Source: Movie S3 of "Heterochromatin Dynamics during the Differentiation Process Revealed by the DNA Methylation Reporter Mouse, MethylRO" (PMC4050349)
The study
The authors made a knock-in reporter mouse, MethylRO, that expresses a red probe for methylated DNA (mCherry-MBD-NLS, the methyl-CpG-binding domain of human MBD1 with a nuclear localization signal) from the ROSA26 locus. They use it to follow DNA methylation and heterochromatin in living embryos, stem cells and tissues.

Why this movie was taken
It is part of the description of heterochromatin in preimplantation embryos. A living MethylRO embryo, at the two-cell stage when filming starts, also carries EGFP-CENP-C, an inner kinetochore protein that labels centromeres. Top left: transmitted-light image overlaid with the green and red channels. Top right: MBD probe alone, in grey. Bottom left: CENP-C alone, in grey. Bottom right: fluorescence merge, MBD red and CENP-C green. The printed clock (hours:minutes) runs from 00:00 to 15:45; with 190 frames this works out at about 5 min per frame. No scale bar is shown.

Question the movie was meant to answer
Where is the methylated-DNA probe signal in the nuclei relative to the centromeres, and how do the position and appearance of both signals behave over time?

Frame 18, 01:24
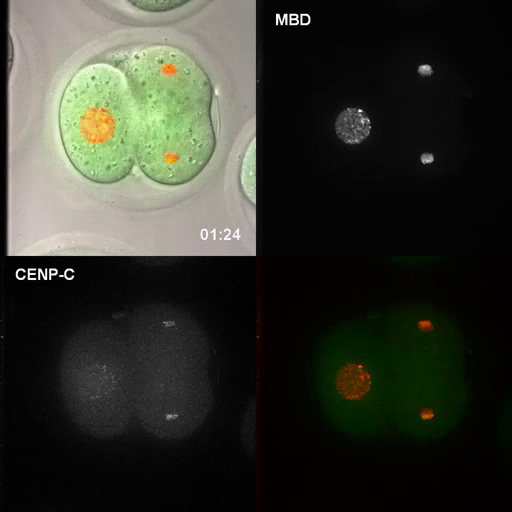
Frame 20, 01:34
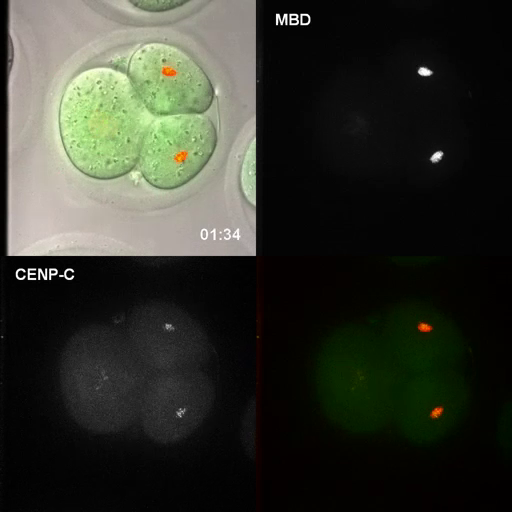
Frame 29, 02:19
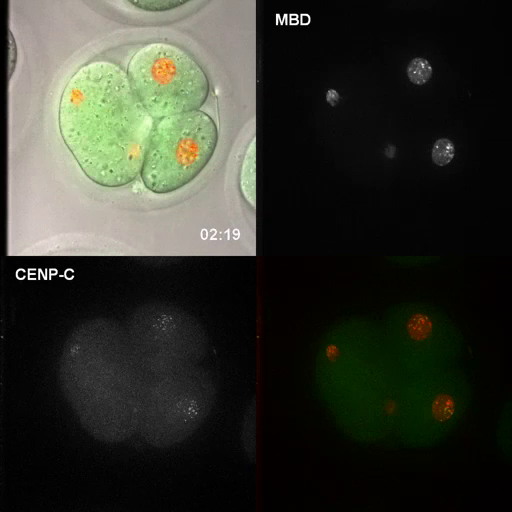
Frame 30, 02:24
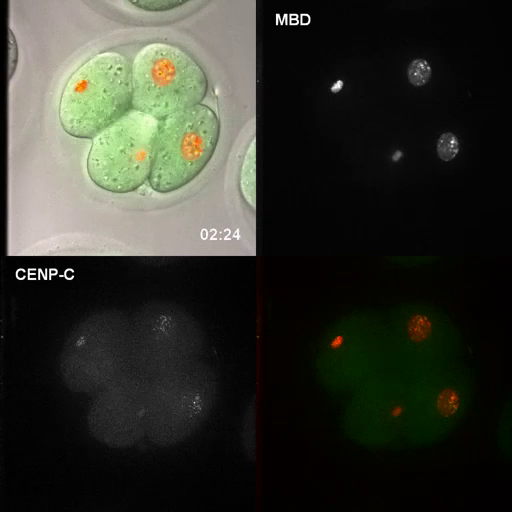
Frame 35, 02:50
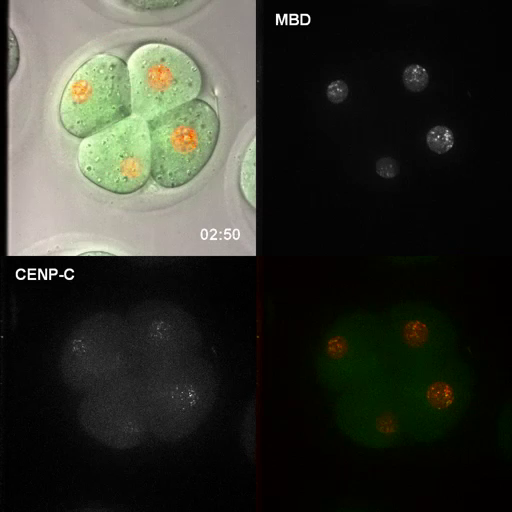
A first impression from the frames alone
The lag between the two lineages shrinks through the four-cell cycle. Seen: the two births are about 60 min apart (chromosome sets apart near 01:14 and 02:14). The MBD-focus fade is weakest about 30 and 55 min later in the younger cells than in the older one. Nuclear probe is lost at about 13:25 in the older and outer younger cells and 13:40 in the inner younger one, a lag of 0 and 15 min. From fade to probe loss takes about 215 min in the older cell but about 185 and 175 min in the younger cells. Inference: younger cells catch up mainly after the fade, so G2 may be shortened, mitotic entry coupled between neighbours, or entry set by a shared embryo-wide timer. Chance variation in one embryo is the main alternative.

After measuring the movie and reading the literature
Younger embryo cells catch up, once only
In one filmed mouse embryo the cells born an hour later lost their nuclear signal for the next division almost together with an older cell, but in the two other embryos that could be timed the gap did not shrink, so this is most likely ordinary cell-to-cell variation.

Against the finding first: the test it most needs, repetition, came out negative. The lag shrinks from birth to mitotic entry in 1 of 3 embryos. The other needed tests (many embryos, a true end of S phase here, separated blastomeres) cannot be run.

What is seen. The right two-cell blastomere enters anaphase at 01:14, the left about an hour later. I tracked three in-focus daughters through the four-cell stage. Probe falls to background at frame 162 in the old cell and one younger cell, and 165 in the other younger cell: a lag of 0 and 15 min. The fade of MBD foci is later in the younger cells by 35-60 min at its minimum, and 55-95 min at half-fall. The observation is confirmed for these three cells.

The near-synchrony does not last. Anaphase comes at about 14:08 in young-left, 14:40 in the old cell and 14:52 in young-bottom. One younger cell overtakes by half an hour; the other does not. Sisters born together end 45 min apart, nearly the size of the effect.

Other embryos. In mmc5, born 15 min apart, probe is lost at frames 162, 164, 166 and 175; 3 of 4 old-young pairs are further apart than at birth, 1 of 4 slightly closer. In mmc2, sampled hourly, a lag of about 3 h becomes about 5-6 h.

Shortened G2 is untested. In mmc5 MBD contrast falls while PCNA foci are still bright, so fade-to-mitosis includes late S. My attempt to time the end of S by counting PCNA spots gave no clean answer, so G2 length stays open. The authors place the weakening in G2.

Literature. The source paper's passages, Figure 5 and supplements that I read give no lags. In PMC9174281, asynchrony at the second and third divisions was not significantly correlated in mouse embryos (P = 0.20). That fits gaps that are not carried over in a fixed way, though it measures spread and not signed lag.

I commit to ordinary variation at about 85%. Shown: the timings and 0 of 2 repeats. Inferred: randomness. Against my reading: both younger cells here had cycles 40-60 min shorter than the old cell. What remains new is one embryo's timings.

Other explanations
Tests needed for any of 1-3: many embryos with birth lag against next lag, a true S-phase end in this embryo, and separated blastomeres. None can be run here; the repeat in other embryos came out against.
1. Shortened G2 in younger cells (about 4%). For: fade-to-loss 155-180 against 210-220 min, 2 of 2 younger cells. Against: the fade is not shown to start G2. In mmc5 MBD contrast falls at about frames 115-135 while PCNA foci are still clear. By eye, PCNA foci go at about 144 (old), 147-152 (young lower-left) and later than 147 (young top). My spot count did not give a clean S-phase end (4-7 spots in the old cell at 144-152, 8-14 and 5-8 in the young), so G2 length is unresolved, not refuted.
2. Coupled mitotic entry between neighbours (about 5%). For: two non-sisters lose probe in the same frame. Against: 162, 164, 166, 175 in mmc5; hours apart in mmc2.
3. Embryo-wide timer (about 3%). Against: the same, most strongly mmc2.
4. Focus or lineage error (about 3%). Loss is a sharp drop with continuous tracks; only the fade is focus-sensitive.
5. Light or injection effects: cannot be tested.

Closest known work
PMC9174281 (opened): live mouse embryos, asynchrony at second, third and fourth divisions per blastomere; second against third not significantly correlated (P = 0.20); third-division spread linked to abortion. Same: the same two divisions and question of carried-over asynchrony. Differs: spread of durations, not signed birth lag to mitotic entry; no replication mark in the passages read. Left as new here: only one embryo's signed timings, which do not repeat.
PMC4050349 (opened in part): the same movies; fade of foci, no lag analysis found.
PMC5563281 (abstract only): Aurora B/C level in one two-cell blastomere changes division speed.
PMC5081708 (abstract only): human 2-8-cell cleavage timing and genealogy.
PMC12262813 (abstract only): asynchronous polarization at the 8-cell stage.

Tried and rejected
Fade minimum as replication clock: broad minima, and half-fall gives larger lags. Automatic PCNA contrast fall as the end of S: gave frame 126 in the top mmc5 nucleus where small foci remain at 144-147. PCNA spot count: no clean end point. Blob tracking: nuclei merged after frame 47, replaced by guided tracking. mmc7 as a fourth embryo: divisions not resolved.

